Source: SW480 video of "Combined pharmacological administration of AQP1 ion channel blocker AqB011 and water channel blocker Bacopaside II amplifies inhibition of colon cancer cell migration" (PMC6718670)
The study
The authors make circular wounds with a pipette tip in confluent layers of human colorectal adenocarcinoma cells, film the wound edge, and test what blocking the proposed ion channel and water channel functions of AQP1 does to cell movement. Two lines are compared: HT29 and SW480.

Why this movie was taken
It shows the SW480 line, chosen for its low AQP1 expression. Four panels side by side, labelled left to right: Vehicle (DMSO plus methanol); AqB011 (20), the ion channel blocker at 20 µM; Bac II (15), bacopaside II, the water channel blocker at 15 µM; Dual, both together. Greyscale transmitted light, no fluorescent marker. Low-serum medium with a mitotic inhibitor (FUDR), 37 °C. The paper describes imaging every 30 min for 24 h; the file has 25 frames and no printed clock, so the interval between movie frames is uncertain (possibly 1 h). Scale bar 100 µm.

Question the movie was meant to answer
How do SW480 cells at a wound edge move and look over time in each of the four treatments, and do the treatments differ?

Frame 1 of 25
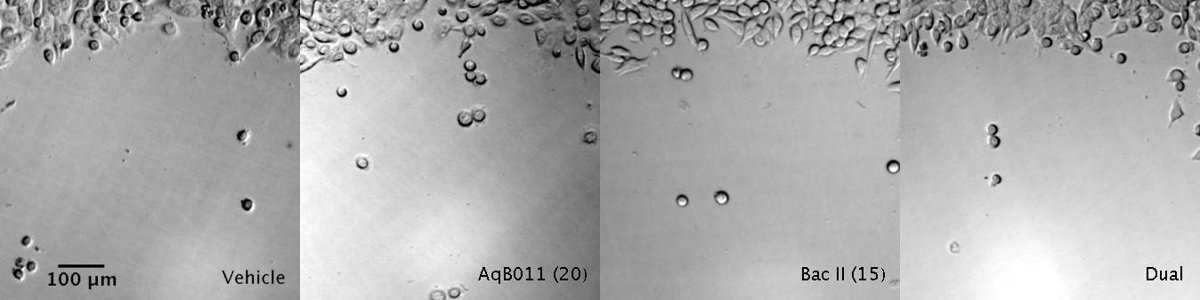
SW480 colorectal carcinoma cells line the margin of a fresh wound in each panel, facing bare substrate into which they can crawl. A crawling cell pushes out an actin-filled lamellipodium, grips the substrate through integrins and pulls its rear forward with myosin. In other cells, AQP1 is thought to assist by letting water, and possibly cations through its proposed ion channel, cross the membrane at the leading edge, where local swelling makes room for actin to grow. AqB011 and bacopaside II test these two functions separately and then together. Because SW480 cells express little AQP1, a weak effect would be expected if the drugs act only through it. FUDR limits division, so gap filling should mainly report migration.

At this starting point the sheet has not yet advanced. The margin mixes rounded cells with spread and spindle-shaped ones, and gaps between neighbours suggest loose cohesion, typical of this line. A few marginal cells already extend thin processes, including one beside the gap in AqB011. The round, isolated cells in the gap are probably survivors or debris from scraping, weakly attached, and their viability is unknown. The margins already differ in shape and density, with more distinct elongated cells in Bac II, so later comparisons must be made against each panel's own start.

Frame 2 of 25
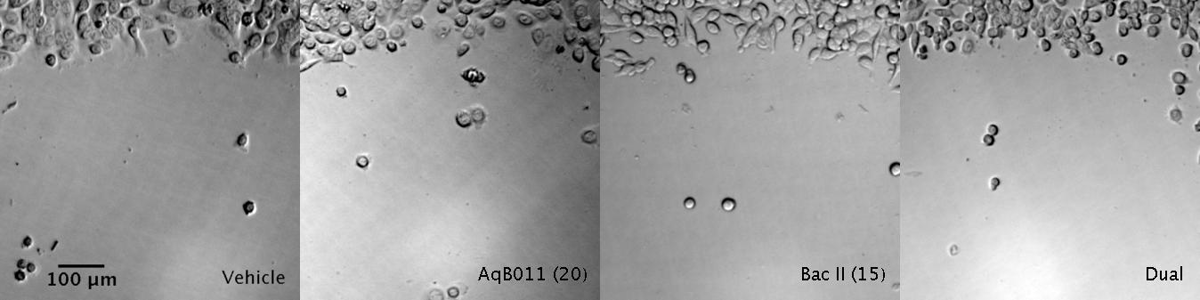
The marginal cells are remodelling their attachments before the sheet makes any clear advance. In Vehicle, one cell now pushes a broad, fan-shaped lamella into the gap, as expected when branched actin assembles behind a newly adhering front. Nearby, a tapered cell has pulled in its point and rounded up, so protrusion and retraction occur side by side and the margin gains little ground.

In Dual, the margin looks rounder and less spread than at the start, and the triangular cell beside the gap has lost its flat shape. Cortical myosin tension is probably outweighing adhesion there. This may be an early drug effect, but scraping, the medium change or cooling could also cause transient rounding. AqB011 cells also look somewhat rounder, whereas many Bac II cells stay elongated. One interval cannot separate treatment from starting differences.

Most isolated round cells have not spread, and their small shifts are not evidence of crawling.

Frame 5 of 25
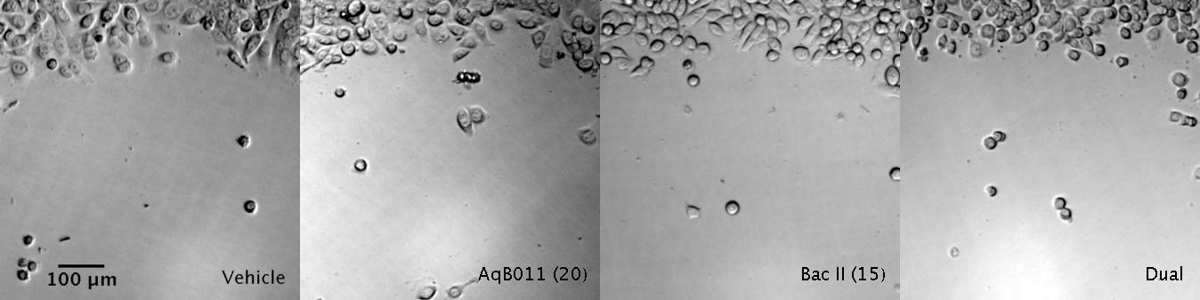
Vehicle cells have begun to crawl. Flattened marginal cells, with nucleoli now easy to see, push forward as individuals and pairs, and two such pairs gain roughly 30-40 µm on the gap. One pair sends a thin tapering lamella ahead. The other advances behind a broad front, then rounds up somewhat, consistent with alternating protrusion and contraction. A dense, round neighbour hardly moves and is overtaken, probably because it lacks effective adhesion.

The treated margins gain much less ground. Bac II cells look more oval and less spindle-shaped than before, so their earlier elongation has not lasted; Dual cells remain compact. Reduced spreading could reflect drug action, but with so little AQP1, off-target effects and starting differences remain possible.

Some isolated cells prove viable: an AqB011 pair in the gap spreads and grows a point, and one round Bac II cell flattens into an angular shape. Adhesion and protrusion are therefore not abolished by either drug alone. The doublet appearing suddenly in the Dual gap probably drifted in and settled.

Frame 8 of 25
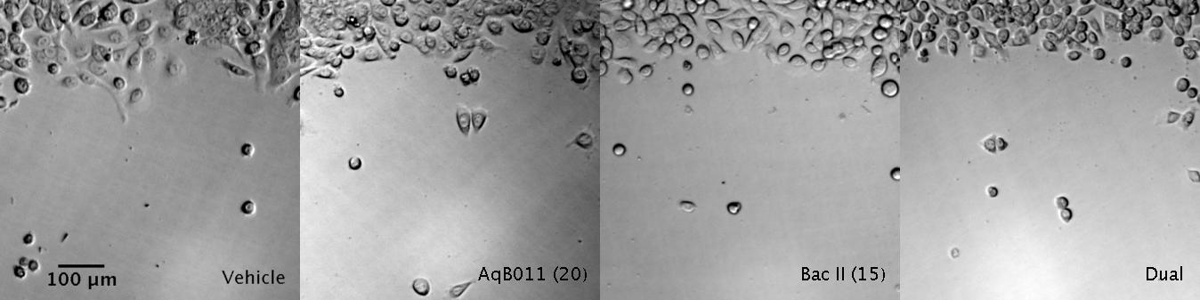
Vehicle cells are now moving by polarised, individual crawling. One marginal cell stretches a narrow lamella into the gap, and its tip gains roughly 40 µm in the last interval alone. A more compact neighbour advances alongside it, about 60 µm in total. Actin assembly and adhesion are probably concentrated at the stretched cell's front while its body lags, so a few leaders make the margin ragged rather than the sheet moving as one.

AqB011 cells still remodel their shape: some marginal cells flatten, and the gap pair separates into two parallel, tapered cells as their contact loosens. Net advance is small. Bac II margins gain a little ground, mainly through a few oval cells, while the angular isolated cell narrows again, so its spreading is not stable.

The Dual margin hardly advances, yet an isolated pair flattens and exposes its nuclei. Combined treatment therefore does not abolish adhesion or spreading; its stronger effect, if real, may be on sustained polarity or traction. Crowding and starting differences remain alternatives.

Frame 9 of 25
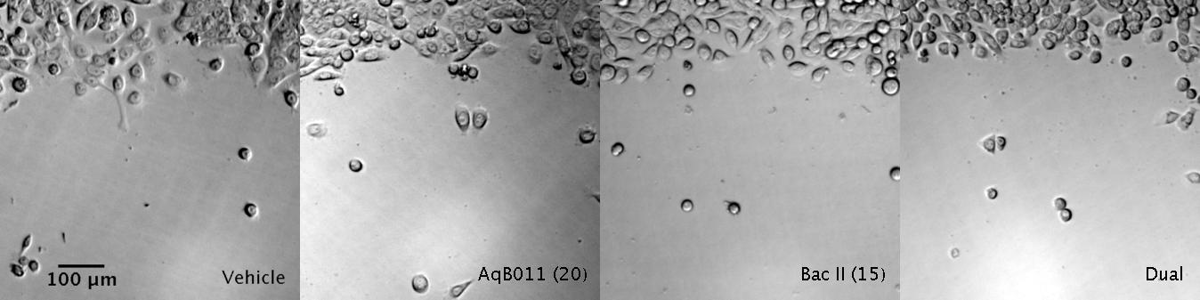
Bac II marginal cells are now crawling in short steps, while their isolated cells still fail to hold a spread shape. Two front cells gain roughly 15-20 µm. One advances behind a broad, thin lamella; the other becomes teardrop-shaped, with a small rounded projection at its trailing end that could be a retracting tail or a bleb. A larger tapered cell beside them withdraws its point and rounds up, leaving a small remnant where the tip had been. This suggests that the adhesion held while cortical contraction pulled the body back. The unstable isolated cell is now fully round.

In Vehicle, the leader's tip also gains about 20 µm, but its compact neighbour pauses, moving only about 5 µm, so the Bac II front cells match the leading Vehicle protrusion for this interval. Water channel block therefore does not stop protrusion or traction here.

The AqB011 pair shortens its points and draws slightly further apart, so its polarity was transient. A flat, well-spread cell appears at the side of that gap; a faint edge already reached the field there one frame earlier, so it is probably crawling in from beyond the field. The Dual margin barely changes.

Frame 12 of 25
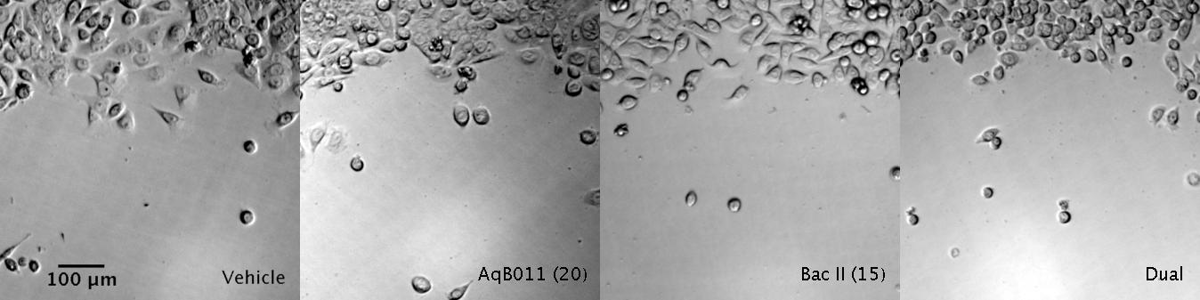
Vehicle cells keep advancing by relay, not behind one permanent leader. The leader's thin lamella withdraws while two compact neighbours crawl past it, one gaining roughly 55 µm in the first interval before nearly stalling. A new triangular cell with pointed ends then reaches the front, and a dense round cell flattens into a spindle, so rounding there was reversible.

Bac II cells now advance clearly in places: an elongated marginal cell gains about 80 µm, so traction and polarity persist. The small projection on the teardrop cell is still there, too long for a typical dynamic bleb; a retained tail or attached fragment is likelier. Another marginal cell reaches a shrunken, dark body that had lain beside the margin, probably a dying cell, and carries it about 45 µm into the gap. Two Dual cells move some 30-40 µm off the margin. In AqB011 the flat side cell is joined by a spread partner, while the central margin gains about as little as Dual's.

Cells shrink into dark, lobed clusters in Vehicle, AqB011 and Bac II, and one Dual doublet cell fragments, probably apoptosis. Its presence in Vehicle suggests FUDR, low serum or wounding may contribute.

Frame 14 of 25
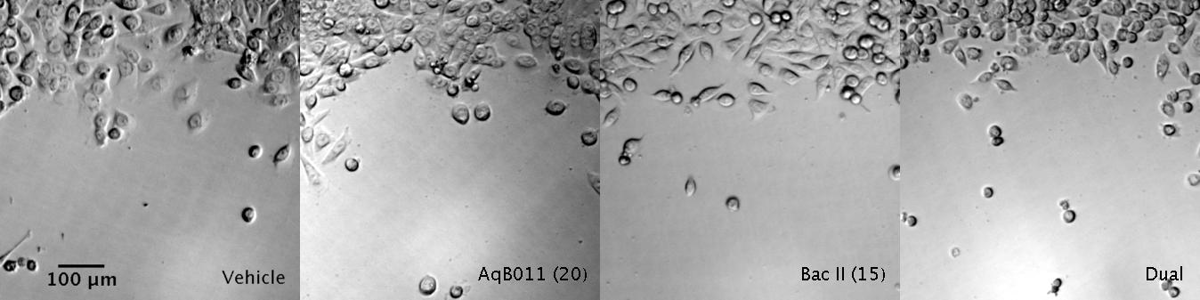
Cells in all four treatments can crawl, but most protrusions are short-lived, so gains are only partly kept. In Vehicle, a new leader reaches some 70 µm past its neighbours, then withdraws at least 30 µm of it. The triangular cell shifts mostly sideways, draws in its long tail and becomes oval, probably because contraction outlasts front adhesion.

In Bac II, a marginal cell elongates to meet an isolated dark, lobed body, probably apoptotic, and both then move about 35 µm into the gap. The cell is probably carrying or beginning to engulf it. Another cell keeps dragging the lumpy dark fragment it met at the margin, and the teardrop cell's small bead also travels with it, favouring attachment in both.

In AqB011, at least four flat, tapered cells now enter from the side of the gap, and another leaves the margin, where dark, lobed clusters persist.

One Dual cell gains about 50 µm, then stalls, while the isolated pair rounds up again. Several Dual cells now contain bright, round inclusions, probably vacuoles. In other work, 15 µM bacopaside II vacuolated SW480 cells from as early as 6 h (PMC6070819), so a drug effect is plausible, although Bac II alone shows this less clearly.

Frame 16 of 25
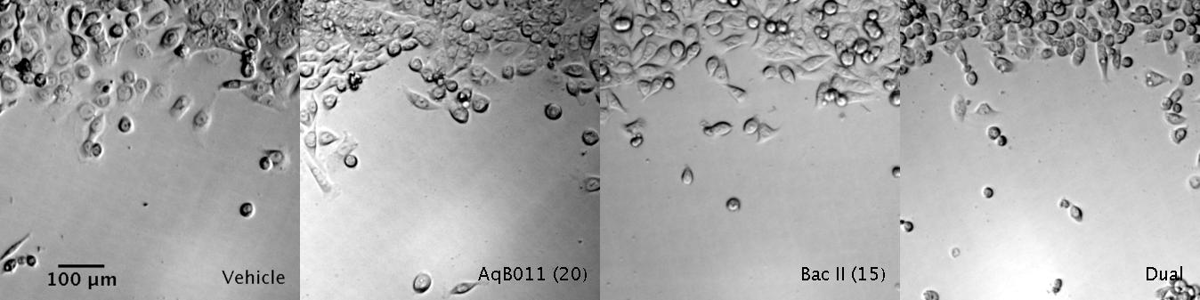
SW480 cells in all four treatments still switch between spreading and rounding, and net gains come from cells that keep pulling forward between retractions. In Vehicle, the dense round cell joins the leading pair as that group stretches a lamella some 50 µm ahead. The lamella then withdraws and a front cell rounds up again, leaving roughly 35 µm of body advance, so contraction probably overtakes weak front adhesion.

In Bac II, three or so front cells leave the margin together, gaining about 55 µm, but the ground behind them is not filled. The cell joined to the dark body flattens into a crescent and draws it back about 35 µm toward the margin. They remain linked, but the body has not shrunk and looks smoother, so engulfment is unproven and it may be a rounded living cell.

In AqB011, the advancing margin reaches the isolated pair in the gap, so the front itself is now moving; a tapered cell also emerges from it, and an isolated round cell becomes a spindle. One Dual cell gains roughly 70 µm, and another isolated cell tapers. New dark, lobed clusters in Vehicle and AqB011 suggest continuing death. Neither single nor combined treatment abolishes traction here.

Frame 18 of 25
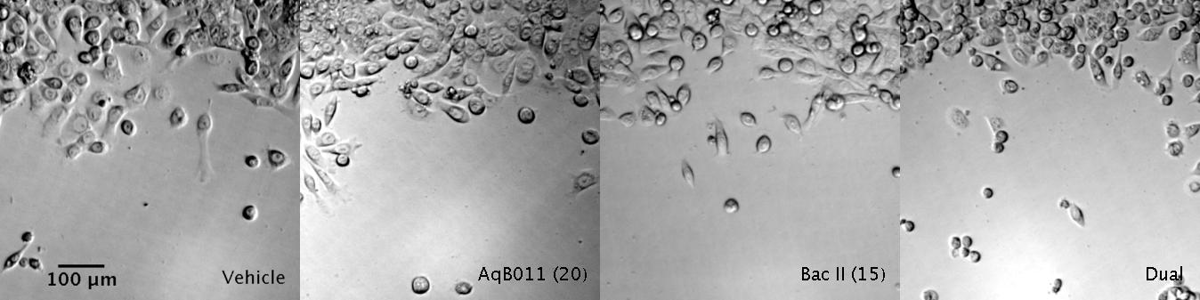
Protrusion now outpaces body movement in the clearest Vehicle leader. It extends a slender lamella roughly 40 µm per interval while its nucleus barely shifts, and the tail linking it to the margin releases. Its front probably adheres well enough to keep growing, but traction has not yet pulled the body forward. The neighbouring lead group stretches, then becomes compact again without net gain.

In Bac II, the close front cells separate and turn, so part of their motion is sideways; one following cell gains about 60 µm. The pair with the dark body appears to rejoin the margin. The lumpy fragment stays attached as its carrier lengthens into a spindle, and an isolated cell elongates without advancing.

AqB011 side cells keep fanning out broad lamellae, while the isolated spindle at the far side of the gap rounds up. One Dual cell apparently leaves the margin, but another draws back about 30 µm. The four round cells newly present in the Dual gap probably drifted in.

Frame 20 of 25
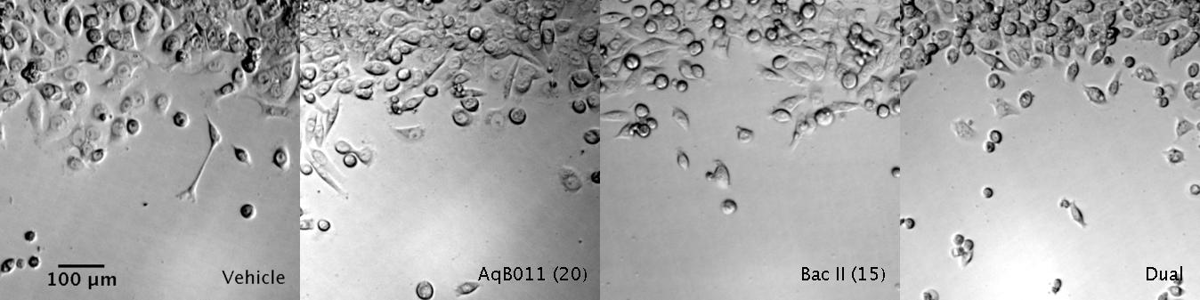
Front extension begins to be turned into body movement in the Vehicle leader. Its lamella thins to a taut shaft with a small forked tip, which gains roughly 50 µm while turning sideways; the nucleus and rear each follow by about 35 µm. Adhesion is probably concentrated at the tip while myosin draws in the rear.

Bac II shows a fuller crawling cycle: the cell carrying the fragment spreads a front lamella and stretches a long tail, then shortens the tail to a hook as its body gains about 75 µm overall. Water channel block thus still permits rapid crawling. Two other isolated cells move back toward the margin, so direction is poorly held.

In AqB011, a flat cell has apparently left the margin, and newly covered ground now increases faster than in the other panels, although several side cells round up, losing their broad lamellae. Two tapered Dual cells gain about 40-55 µm, and one of the four settled cells begins to flatten, so it is viable. Dual cover has grown about as much as Bac II's since the start, both less than Vehicle or AqB011.

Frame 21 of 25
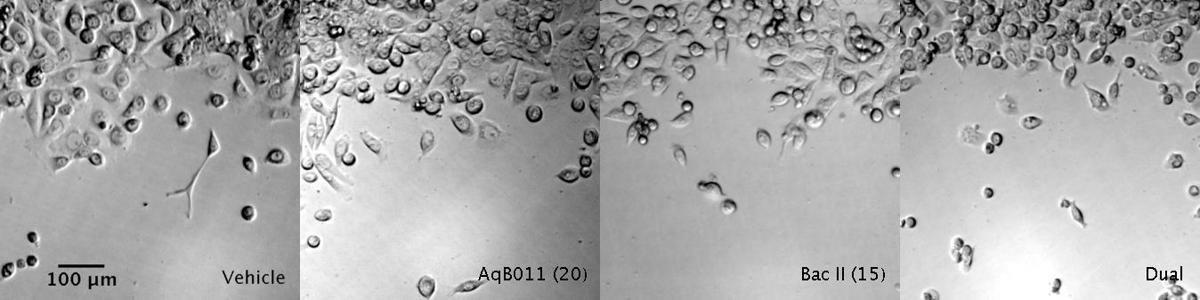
The Vehicle leader is now both exploring and moving: its forked tip grows into two long arms, one continuing about 40 µm into the gap, while the nucleus follows by about 20 µm and the rear by about 35 µm. Traction thus works alongside protrusion, although two competing fronts probably weaken its direction.

In AqB011, side cells that had rounded up spread again. Two cells joined by a narrow bridge come apart; one flattens into an oval and the other tapers and moves off. Both were already separate, nucleated cells before they touched, so the bridge is a stretched contact and not a division link. The isolated flat cell narrows to a teardrop as it travels roughly 35 µm, mostly sideways. A tapered marginal cell rounds up, and the dark, lobed cluster beside it shifts with it, probably attached. Ion channel block leaves shape change and crawling possible.

The Bac II fragment carrier loses its broad lamella and curls toward a round neighbour, ending its fast run. One Dual cell gains about 50 µm; most others barely move.

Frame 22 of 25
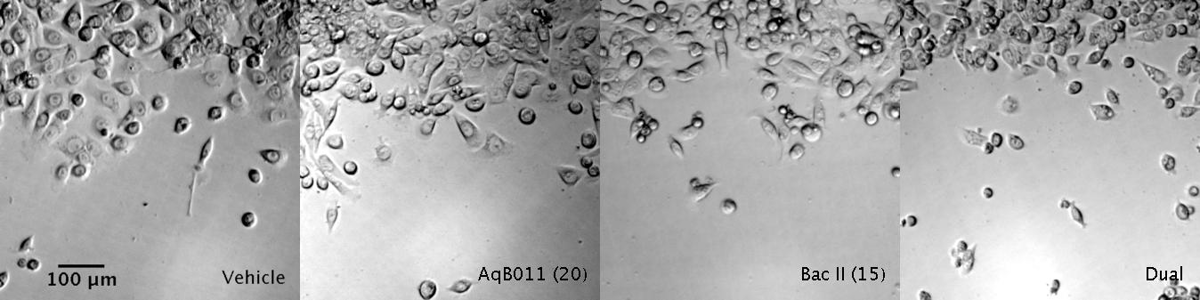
The Vehicle leader settles on one front: its side arm is withdrawn, leaving a single straight shaft that no longer lengthens, while the body elongates and moves about 20 µm toward the tip. Rear traction now outpaces protrusion, probably because the surviving tip remains anchored.

In Bac II, an oval cell and its attached dark round partner move 30-40 µm into the gap, probably with the spread cell pulling. Two overlapping cells come apart; one becomes a compact oval while a thin process remains beside the other. Nearby dark round bodies now cluster on a crescent-shaped cell, perhaps apoptotic fragments, though their origin is unclear. The fragment carrier releases its round neighbour and spreads again without clear advance, so its curled state was a pause.

AqB011 marginal cells flatten and taper, and a side cell becomes a spindle. The same Dual runner gains another 50 µm, a flatter cell with a bright vacuole-like inclusion gains roughly 35 µm, and a cell in the settled group spreads further. Both treatments still reorganise adhesion, with patchy advance.

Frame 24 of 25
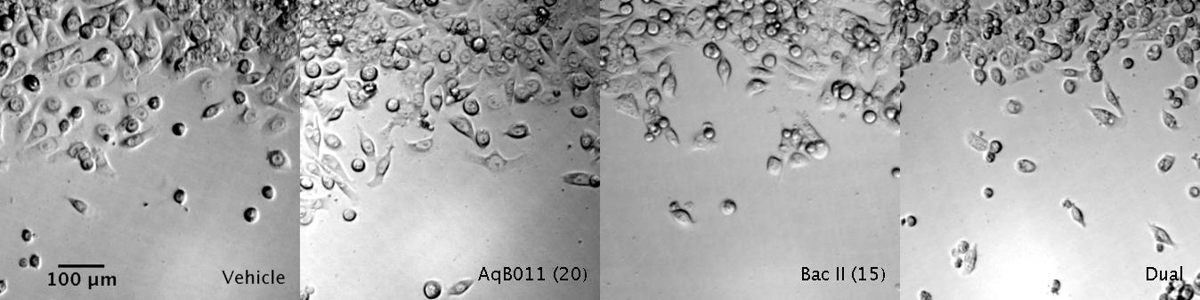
The Vehicle leader completes its crawling cycle by pulling itself down its own anchored shaft. The body first gains about 40 µm, then some 75 µm as the shaft collapses into a compact cell beside its old tip. The tip barely moved, which supports my reading of firm front adhesion with myosin probably drawing in the rear. A former lead-pair cell breaks away as a spindle, about 80 µm from its start.

Bac II cells also translocate: the fragment carrier rounds, then tapers and travels some 60-70 µm with its cargo, leaving its round neighbour behind. Near the clustered dark bodies, an elongated cell contracts to a teardrop and gains about 80 µm. The cell with the dark partner flattens into a fan.

One AqB011 cell spreads a broad crescent lamella, gaining about 35 µm, while a flat neighbour tapers. Two separate Dual cells move roughly 55-70 µm. Fast individual runs thus persist under both blockers, though they do not measure overall margin advance.

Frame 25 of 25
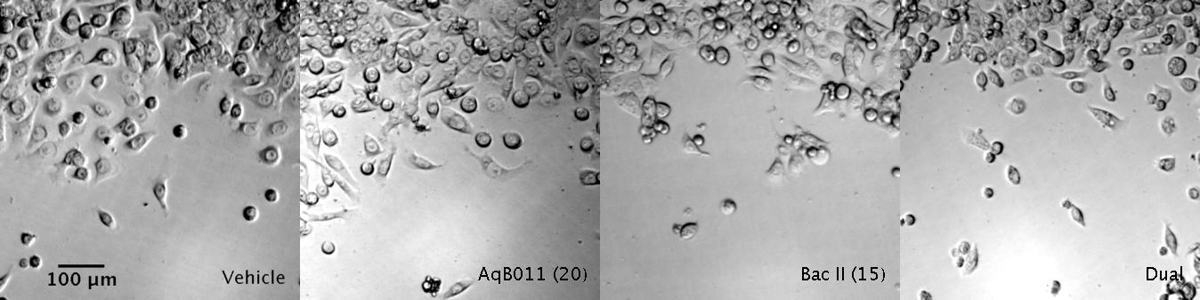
SW480 cells end the movie as they have moved throughout: by repeated spreading, pulling and rounding, with no treatment showing a halt in crawling. The Vehicle leader restarts after its collapse, regrowing points at both ends as its body shifts about 40 µm sideways, so rounding was part of its cycle. The former lead-pair spindle gains about 65 µm with its tail trailing, and a marginal cell fans out a lamella.

Two forward AqB011 cells round up while a flat neighbour stays pointed. The Bac II fragment carrier shortens and rounds but still moves about 30 µm. One Dual cell gains roughly 35 µm; most hold their positions, and several carry bright, vacuole-like inclusions. In AqB011, an isolated cell that had stayed smooth is replaced by a dark, lobed cluster, probably apoptosis.

The gap stays open in every panel. Since the start, mean cell-covered depth has grown about 220 µm in both Vehicle and AqB011, against roughly 120 µm in Bac II and 105 µm in Dual. Ion channel block alone thus shows no net deficit here, while the two bacopaside panels lag; one field each and unequal starts leave that lag uncertain.

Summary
SW480 cells close a wound mainly as loosely cohesive individuals. Actin probably drives the front, adhesions grip it, and myosin pulls the body up, but many fronts lose hold and round up. No clock is shown; if frames are 1 h apart, the movie spans about 24 h. Frames 1-2 (0-1 h) show attachment remodelling without clear advance. By frames 5-9 (4-8 h), Vehicle cells crawl out singly and in pairs and gain about twice the ground of any treated panel. From frames 12-16 (11-15 h), Bac II and some Dual cells make substantial runs, flat AqB011 cells enter from the side, and the AqB011 margin reaches cells isolated in its gap. In frames 18-24 (17-23 h), a Vehicle leader extends a long shaft, anchors its tip and pulls its body down it, while AqB011 catches up and Bac II stops gaining cover after about frame 21. By frame 25, mean cell-covered depth has grown about 220 µm in Vehicle and AqB011, 120 µm in Bac II and 105 µm in Dual. All gaps remain open.

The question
Partly answered. Cells in every treatment spread, taper, crawl and round up, so neither blocker nor their combination abolishes motility (frames 8, 16, 21 and 25). AqB011 starts slowly but ends level with Vehicle, in the centre of the field as well as where cells enter from the side. Bac II and Dual gain about half as much; Bac II ends with many rounded cells and clumps, and Dual with compact cells and separate runners. In the companion HT29 movie, a higher-AQP1 line, the AqB011 sheet gains about half of its vehicle's ground and Dual least, so the lack of an AqB011 deficit here fits low AQP1. The bacopaside lag is harder to assign to AQP1: an earlier study found minimal effect on SW480 migration, but growth arrest and apoptosis at 15 µM, and could not exclude other targets (PMC6070819). There is one field per treatment, with unequal starting margins, and cell death in several panels. The movie cannot establish a statistical difference or AQP1 dependence.

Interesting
First, the Vehicle leader separates extension from body transport: its shaft grows ahead, then its body travels to a nearly fixed tip (frames 18-24). This suggests alternating protrusion and contraction. I am confident of the sequence in this one cell, not of the mechanism. Imaging actin, paxillin and myosin, with traction microscopy and myosin inhibition, would test it.

Second, Bac II cells carry attached bodies: both members of a round doublet lying near the margin at the start, one of them soon shrunken and dark, are later carried by crawling cells. Multicellular clumps of mostly round cells lie ahead of the margin by frame 25. This could reflect adhesion between cells exceeding grip on the substrate, or collection of dying cells. E-cadherin imaging, viability dyes and replicate fields would help.

Third, Dual cells gain bright, round inclusions from about frame 12, less clear in Bac II alone and not evident in Vehicle or AqB011. Bacopaside II is known to vacuolate SW480 cells, possibly by autophagy (PMC6070819), so the lag could partly reflect stress and not water channel block. Separately, dark, lobed clusters form in several panels, including Vehicle, probably by apoptosis; FUDR, low serum or wounding could contribute. LC3 and caspase-3/7 imaging, with each factor omitted in turn, would tell.

